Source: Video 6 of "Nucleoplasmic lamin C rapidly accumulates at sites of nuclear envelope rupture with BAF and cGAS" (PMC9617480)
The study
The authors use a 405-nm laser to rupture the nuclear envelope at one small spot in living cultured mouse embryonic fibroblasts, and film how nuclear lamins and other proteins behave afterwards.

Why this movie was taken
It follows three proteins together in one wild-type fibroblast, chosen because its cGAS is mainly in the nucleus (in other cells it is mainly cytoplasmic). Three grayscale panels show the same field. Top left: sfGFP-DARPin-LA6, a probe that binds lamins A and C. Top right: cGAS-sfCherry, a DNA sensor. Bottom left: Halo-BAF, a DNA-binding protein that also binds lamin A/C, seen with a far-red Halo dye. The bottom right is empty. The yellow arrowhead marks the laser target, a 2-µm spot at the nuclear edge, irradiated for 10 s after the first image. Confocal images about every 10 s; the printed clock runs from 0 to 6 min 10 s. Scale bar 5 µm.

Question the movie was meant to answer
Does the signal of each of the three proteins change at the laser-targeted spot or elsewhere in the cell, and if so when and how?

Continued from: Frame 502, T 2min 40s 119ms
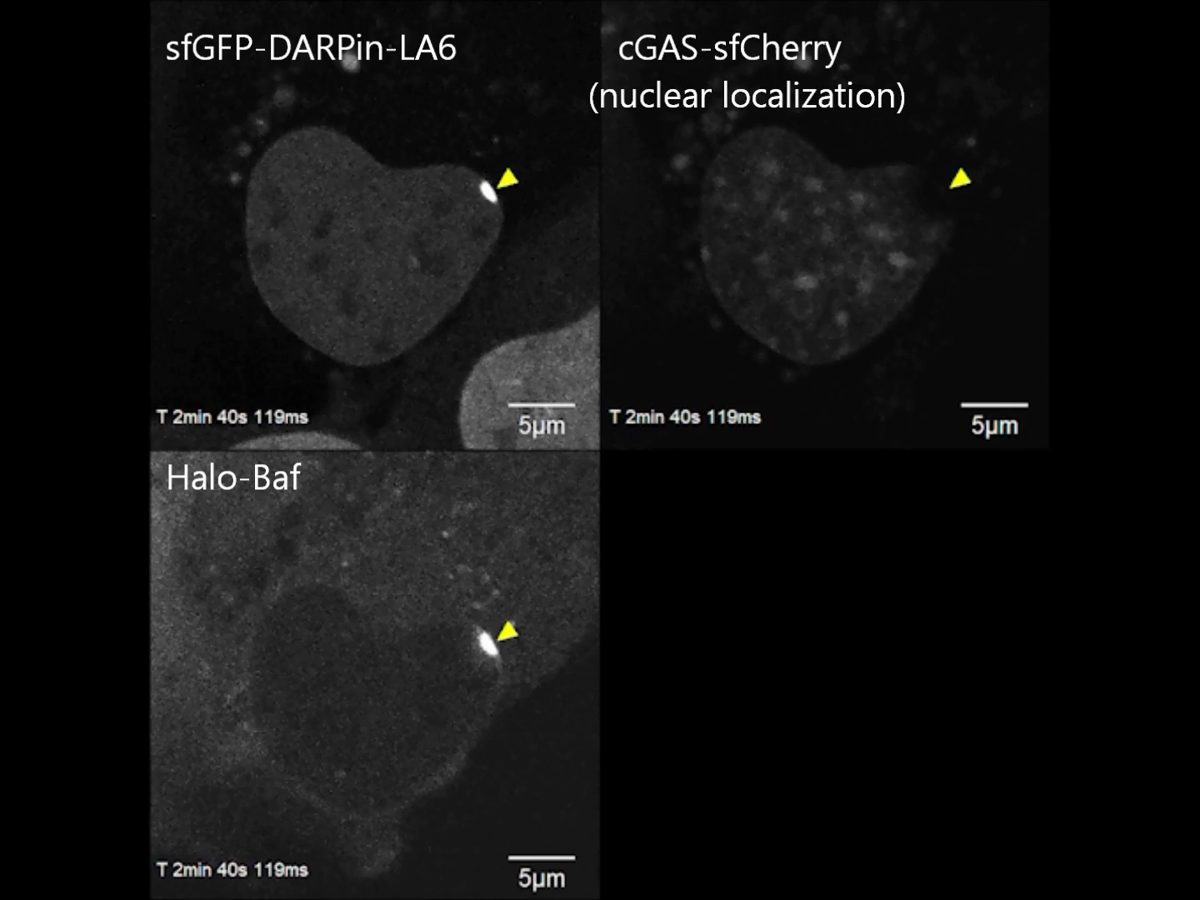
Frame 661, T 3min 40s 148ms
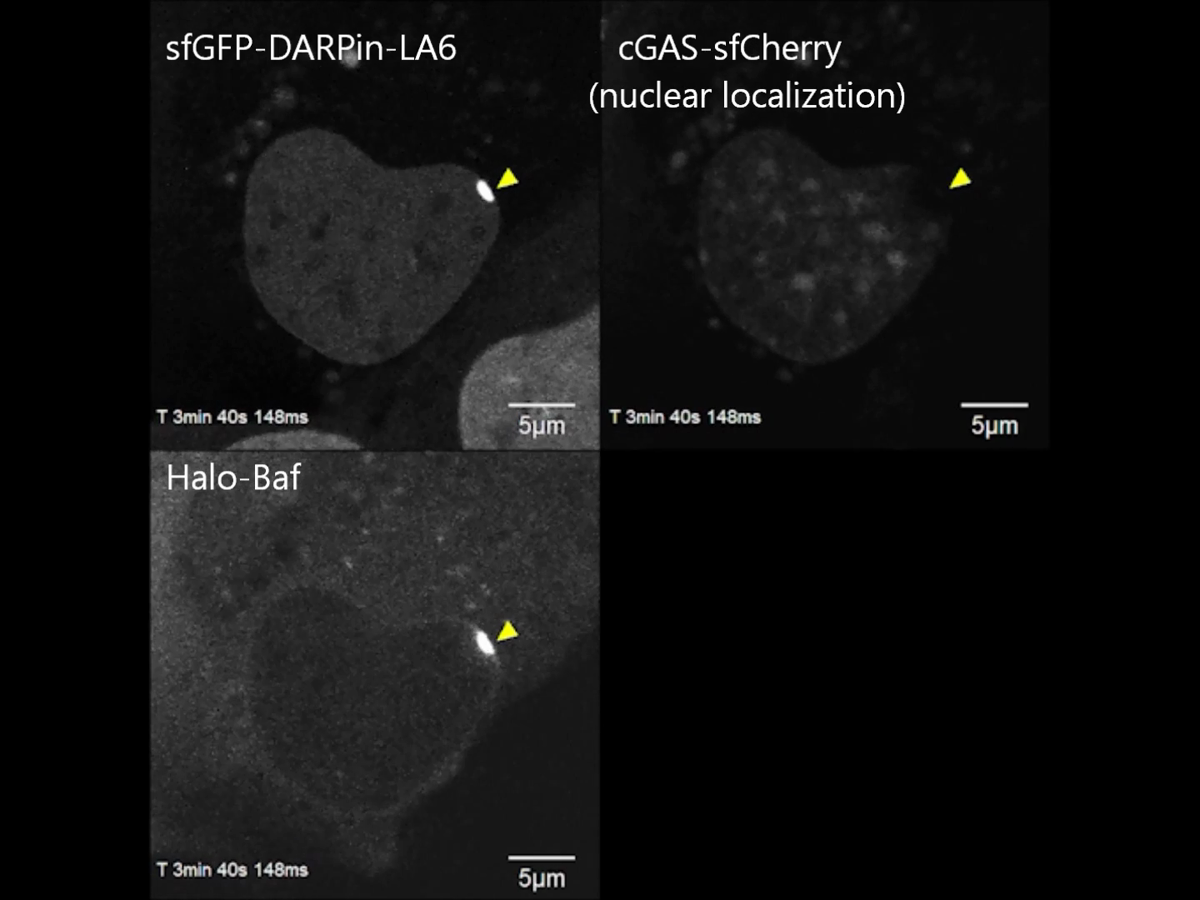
The nucleus holds its repair patch in a stable state, while a faint BAF fringe around the bar persists. The lamin A/C and BAF bars keep nearly the same length and overlap, and both follow a slight shift of the nucleus, so the patch is anchored to the nuclear edge rather than to cytoplasmic structures.

The BAF fringe recurs from image to image, beside both ends of the bar and on its nuclear side. This makes brief defocus an unlikely sole cause and fits BAF binding on neighbouring chromatin and envelope, though glow from the intense bar remains possible. The probe shows no matching spread, so lamin is probably held more firmly in the patch.

BAF does not flood the interior, but its nuclear signal is slowly rising, by roughly a sixth since its low point at 30 s, while the cytoplasmic level barely changes. Unbleached BAF may be returning through nuclear pores or passing a breach that is not yet fully closed; the movie cannot separate these. The lamin probe does not visibly build up in the cytoplasm. cGAS neither accumulates nor refills its gap.

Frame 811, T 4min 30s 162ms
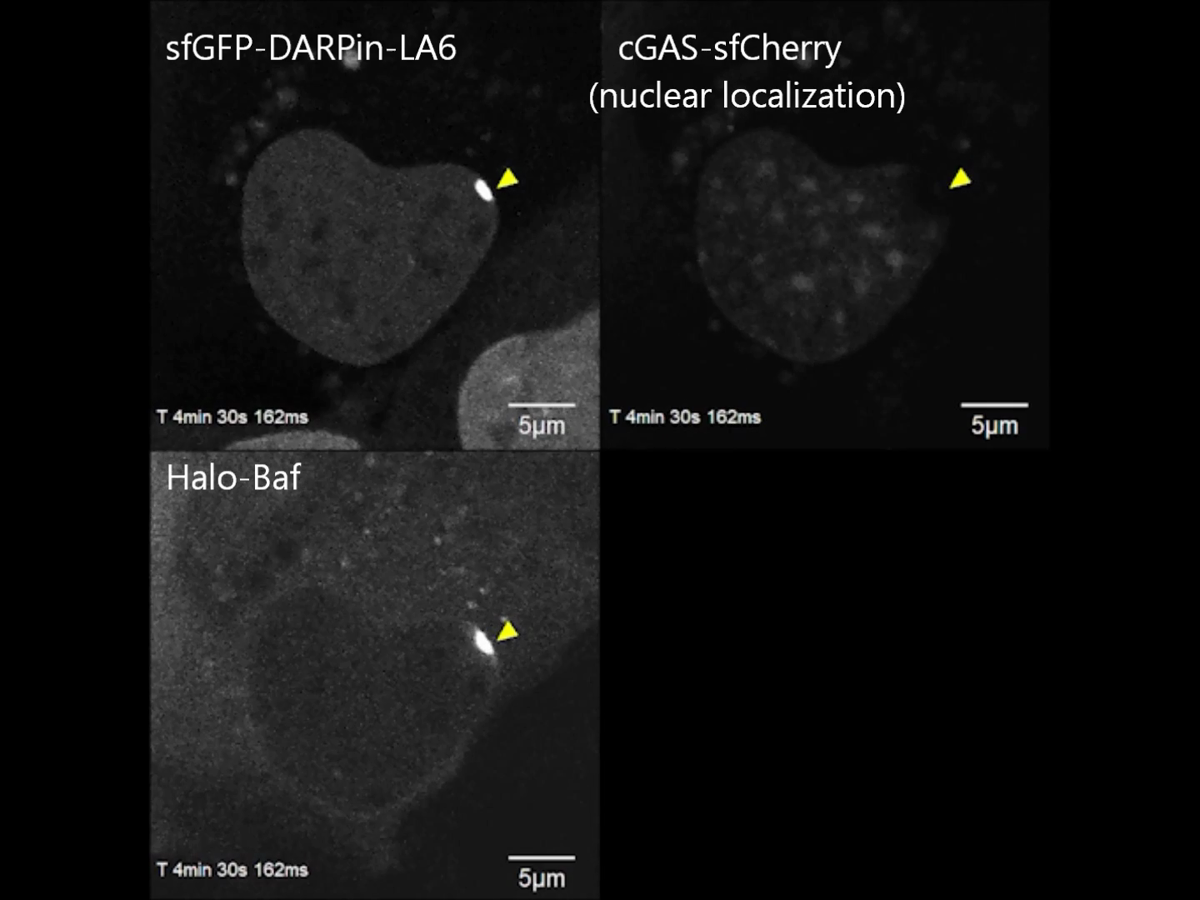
The nucleus keeps its repair patch through this interval with almost no growth, spread or loss. The lamin A/C and BAF bars stay matched at the injured edge, and BAF's faint fringe persists without advancing steadily. The patch has therefore outlasted the rapid recruitment phase by minutes, but both bars remain saturated, so molecules could still be exchanging or slowly leaving unseen. BAF remains lower in the nucleus than in the cytoplasm, yet it continues to creep up inside, now about a fifth above its low point, which fits slow entry or exchange rather than a renewed large breach.

cGAS still neither gathers at the target nor refills its gap, while its foci keep their positions and dim slightly, probably from imaging. Its absence from the patch does not mean that DNA stayed hidden, because BAF accumulation argues for exposure. In a companion recording of a cell with cytoplasmic cGAS, cGAS does build up on a BAF-rich rupture patch within about a minute, so BAF on the DNA is not enough to exclude it. More likely, this cell has too little free cytoplasmic cGAS to supply the site: in other work nuclear cGAS is tethered tightly to chromatin (PMC6927687).

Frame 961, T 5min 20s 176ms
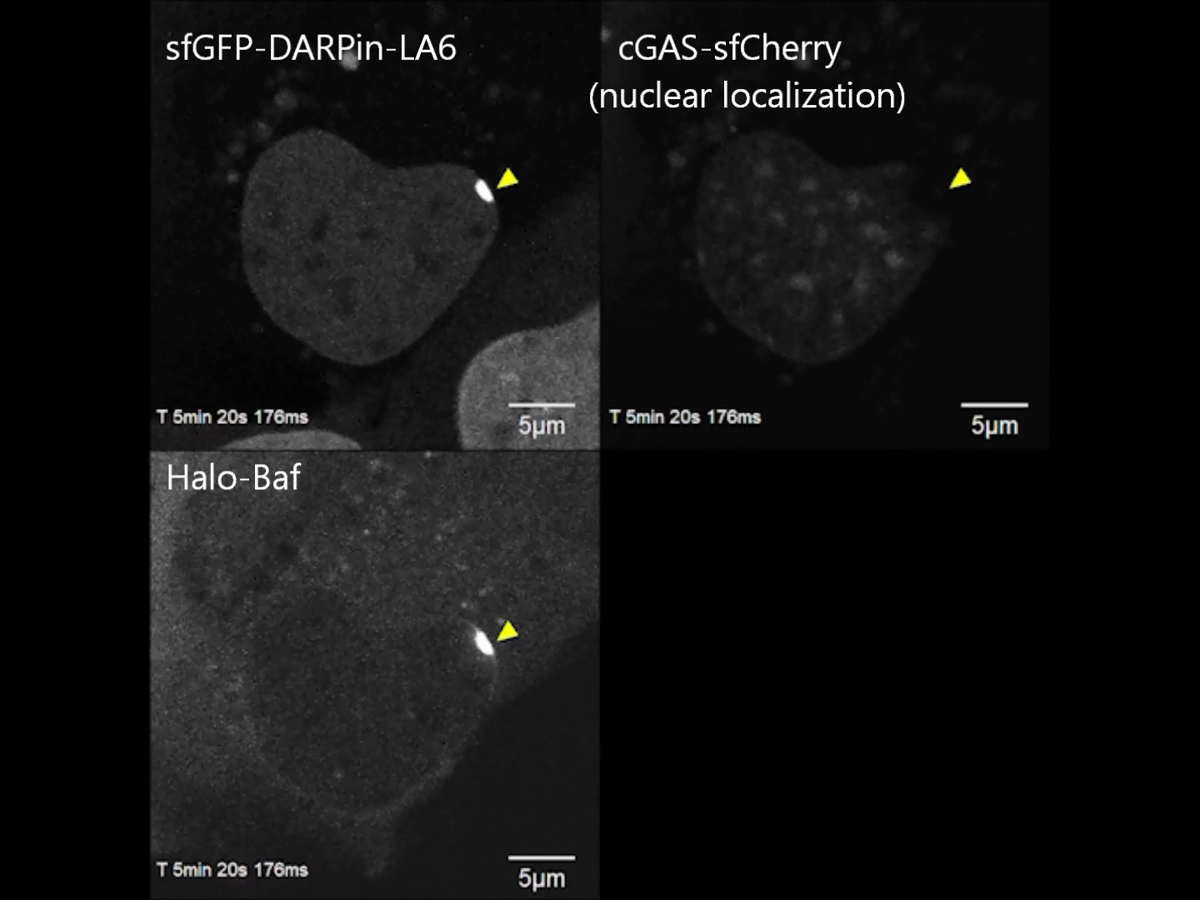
The nucleus keeps its repair patch essentially unchanged past five minutes, with the lamin A/C and BAF bars still matched in place and length. BAF's fringe also holds: a thin line runs from the bar along the adjoining nuclear edge in some images and is barely visible in others, with no steady advance beyond about 1–1.5 µm from the bar ends. A limited set of neighbouring sites, perhaps chromatin beside the injury or LEM-domain proteins of the inner nuclear membrane, would fit this, as would glow from the bar.

The lamin probe still shows no such fringe. It remains evenly spread in the nucleoplasm, but that pool has fallen by roughly a quarter since 20 s, several times more than in the unirradiated neighbour, while no probe builds up in the cytoplasm. Part of the mobile lamin pool has therefore probably been captured in the patch; a slow, diluted leak could also contribute.

cGAS still does not join the patch, and its gap remains. Its foci dim further without moving, most simply through bleaching.

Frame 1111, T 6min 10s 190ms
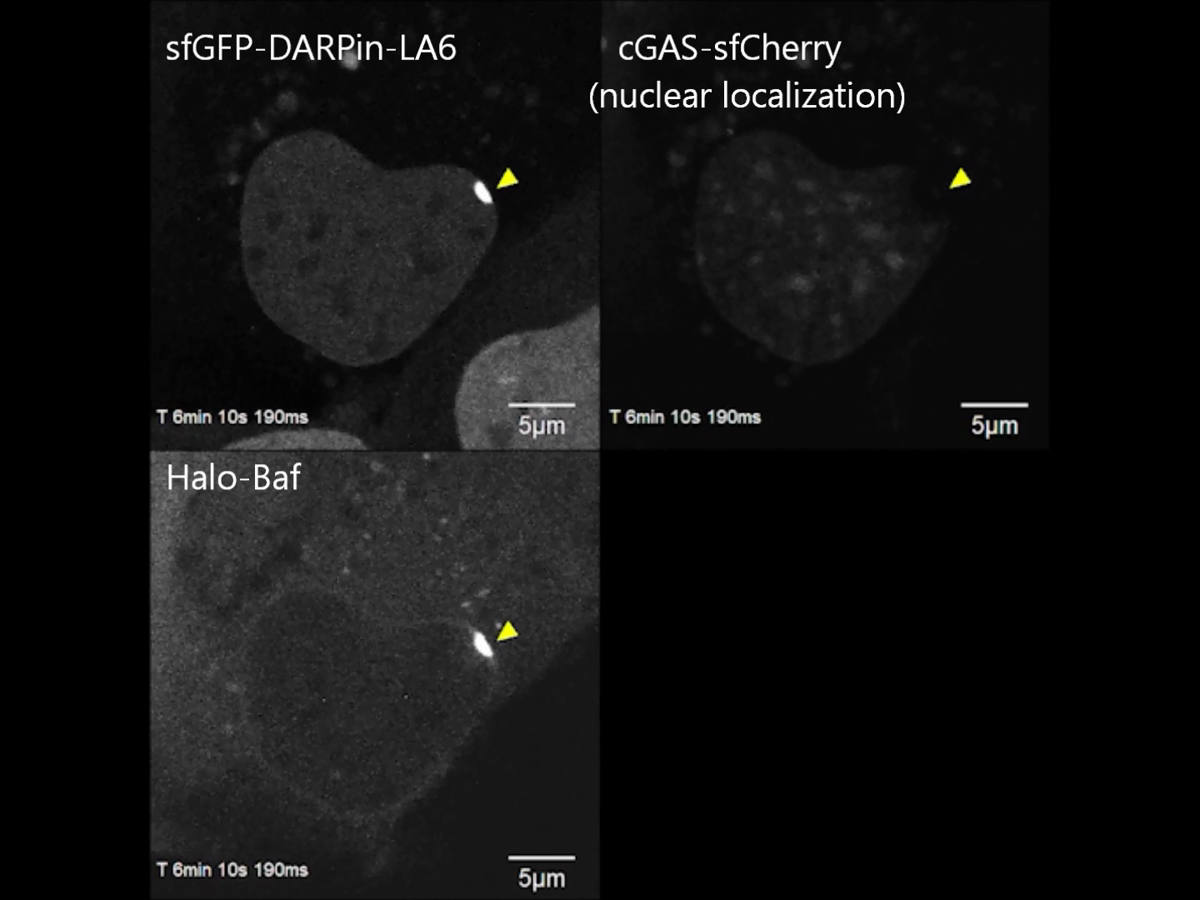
The nucleus ends the recording with its repair patch intact: lamin A/C and BAF still share one short bar at the injured edge about six minutes after irradiation. Neither bar clearly grows or disperses, so the recruitment that began by 30 s has given way to a lasting deposit, although saturation still hides any turnover. BAF's fringe around the bar stays faint and varies between images, as expected of a small pool exchanging with nearby sites or of small changes in focus.

The nucleoplasm keeps an even, though reduced, lamin-probe signal. Inside the nucleus BAF has risen by about a quarter from its low point at 30 s, while remaining below the cytoplasm and below its own starting level. Nuclear and cytoplasmic BAF are thus still slowly exchanging or mixing, so the barrier is largely but not provably restored; membrane sealing is not tested here.

cGAS never gathers at the target. Its gap keeps nearly the same depth and shape that it had at 20 s, and its dim foci hold position. In this cell, then, BAF and lamin A/C accumulate without detectable cGAS recruitment, probably because nuclear cGAS remains held on chromatin.

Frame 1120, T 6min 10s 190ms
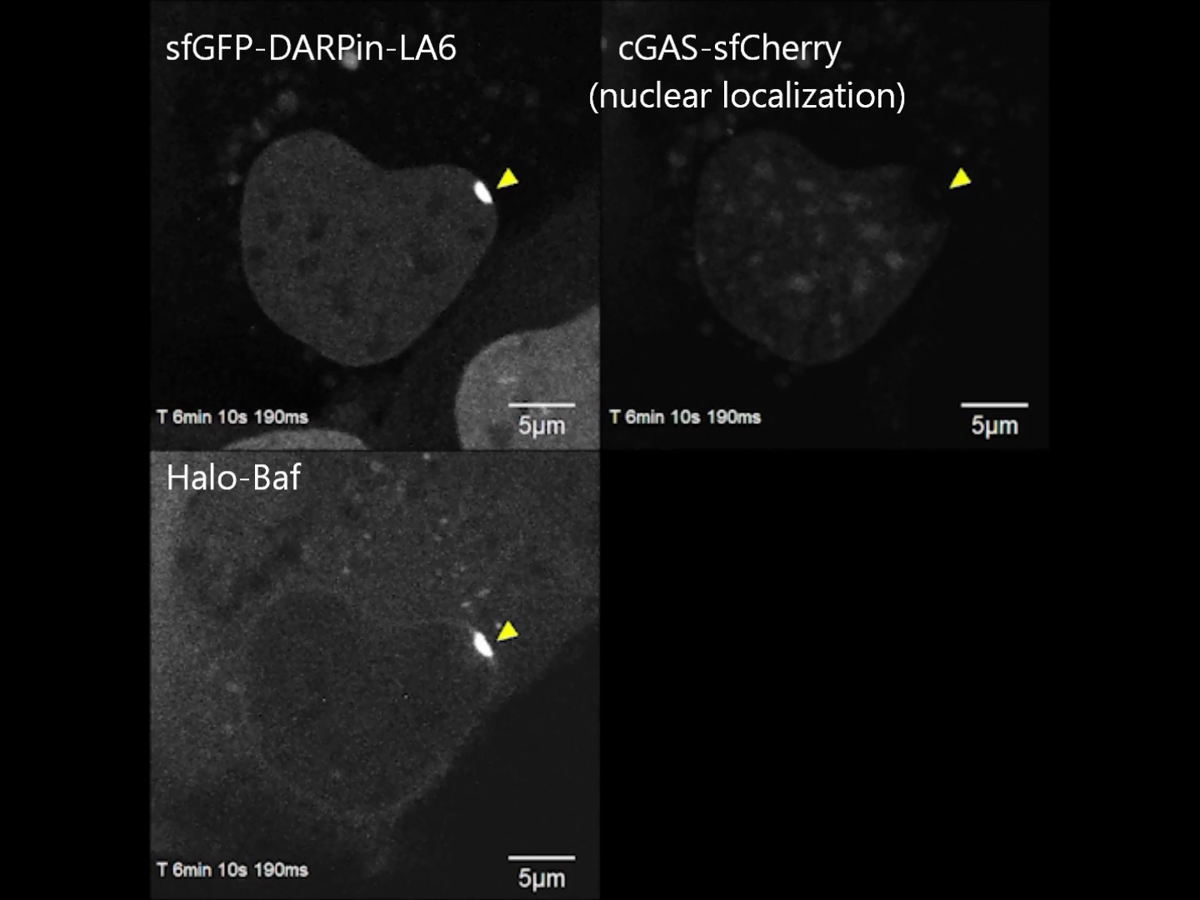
The cell has not advanced: the clock still reads 6 min 10 s, so this is the last recorded moment held on screen, and no biological time has passed. Lamin A/C and BAF still share their short bar at the injured nuclear edge, and cGAS is still missing there. This sameness adds no evidence that the patch is stable; that rests on the earlier timed images, in which the bars persisted for minutes after forming.

The movie's answer for this cell therefore stands: BAF and lamin A/C gather at the rupture from about 30 s and remain, whereas cGAS loses signal at the target when irradiated and never visibly recovers or accumulates. Retention of cGAS on intact chromatin is the likeliest reason, but one cell cannot prove it. What the recording leaves open is whether BAF is needed to bring lamin there, and when the membrane reseals.

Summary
A nucleus normally keeps cytoplasmic BAF away from its DNA. When the envelope breaks, BAF can bind exposed chromatin and, because it also binds lamin A/C, could hold mobile lamin there. At time zero this fibroblast had mostly cytoplasmic BAF, diffuse nucleoplasmic lamin A/C probe, and cGAS in nuclear foci, probably on chromatin. Irradiation dimmed all three at the target by 10 s, mainly through photobleaching. By 20 s the lamin probe and BAF were refilling by diffusion, while the cGAS gap had deepened and widened. At 30 s BAF was clearly enriched at the injured edge and the lamin probe faintly; both were strong by 50 s. They built into overlapping bars about 2 µm long, growing quickly to 70 s and slowly afterwards. The early lamin is probably lamin C, as reported in these fibroblasts (PMC11645434). The bars persisted to 6 min 10 s, with a faint BAF fringe around the bar from about 2 min 20 s. BAF inside the nucleus rose slowly after 30 s, and the nucleoplasmic lamin probe declined. cGAS never gathered at the target; its foci dimmed in place. No marker reported membrane resealing.

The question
For this cell, the movie answers clearly which proteins visibly accumulate. Lamin A/C probe and BAF first lose signal at the target (10 s), then gather from 30 s and remain as short bars through 6 min 10 s. cGAS loses signal there (10–20 s) and shows almost no recovery and no accumulation. Elsewhere, cGAS foci fade gradually; the lamin probe stays evenly nucleoplasmic but falls by about a quarter after 20 s, against about 6% in the unirradiated neighbour; and nuclear BAF, always below the cytoplasm, regains about a quarter from its low at 30 s. The 0 and 20 s images give the before and after; 30–40 s, 2 min and 6 min 10 s show recruitment and persistence. BAF rises more steeply than lamin, but which arrives first, late turnover in the saturated bars, and why cGAS stays away are answered only partly or not at all. In a companion recording, a cell with cytoplasmic cGAS does accumulate it at the rupture, which points to the location of the cGAS pool.

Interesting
1. BAF forms a faint fringe beside its bar, both along the envelope and into the nucleus, without a visible lamin counterpart. BAF may bind neighbouring chromatin or LEM-domain proteins, or the bright bar may simply glow. Confidence is low to moderate. Unsaturated z-stacks, FRAP of the bar and BAF mutants unable to bind LEM-domain proteins would test this.

2. The cGAS gap keeps nearly the same depth and shape from 20 s to the end and is wider than the repair bars. Chromatin-held cGAS probably exchanges slowly, and bleaching extends beyond the rupture. I am fairly sure of the persistence, less of the cause, because damage could also remove cGAS binding sites. Conventional FRAP without rupture, a DNA stain and a chromatin-binding cGAS mutant would separate these.

3. The BAF contrast between cytoplasm and nucleus weakens after 30 s, mainly because nuclear BAF rises while the cytoplasm near the nucleus barely changes. Unbleached BAF may return through pores or enter through an incompletely sealed breach; a change in focus could contribute. Confidence in the rise is moderate, in its cause low. An unirradiated cell and one bleached without rupture, with a leakage reporter, would distinguish them.

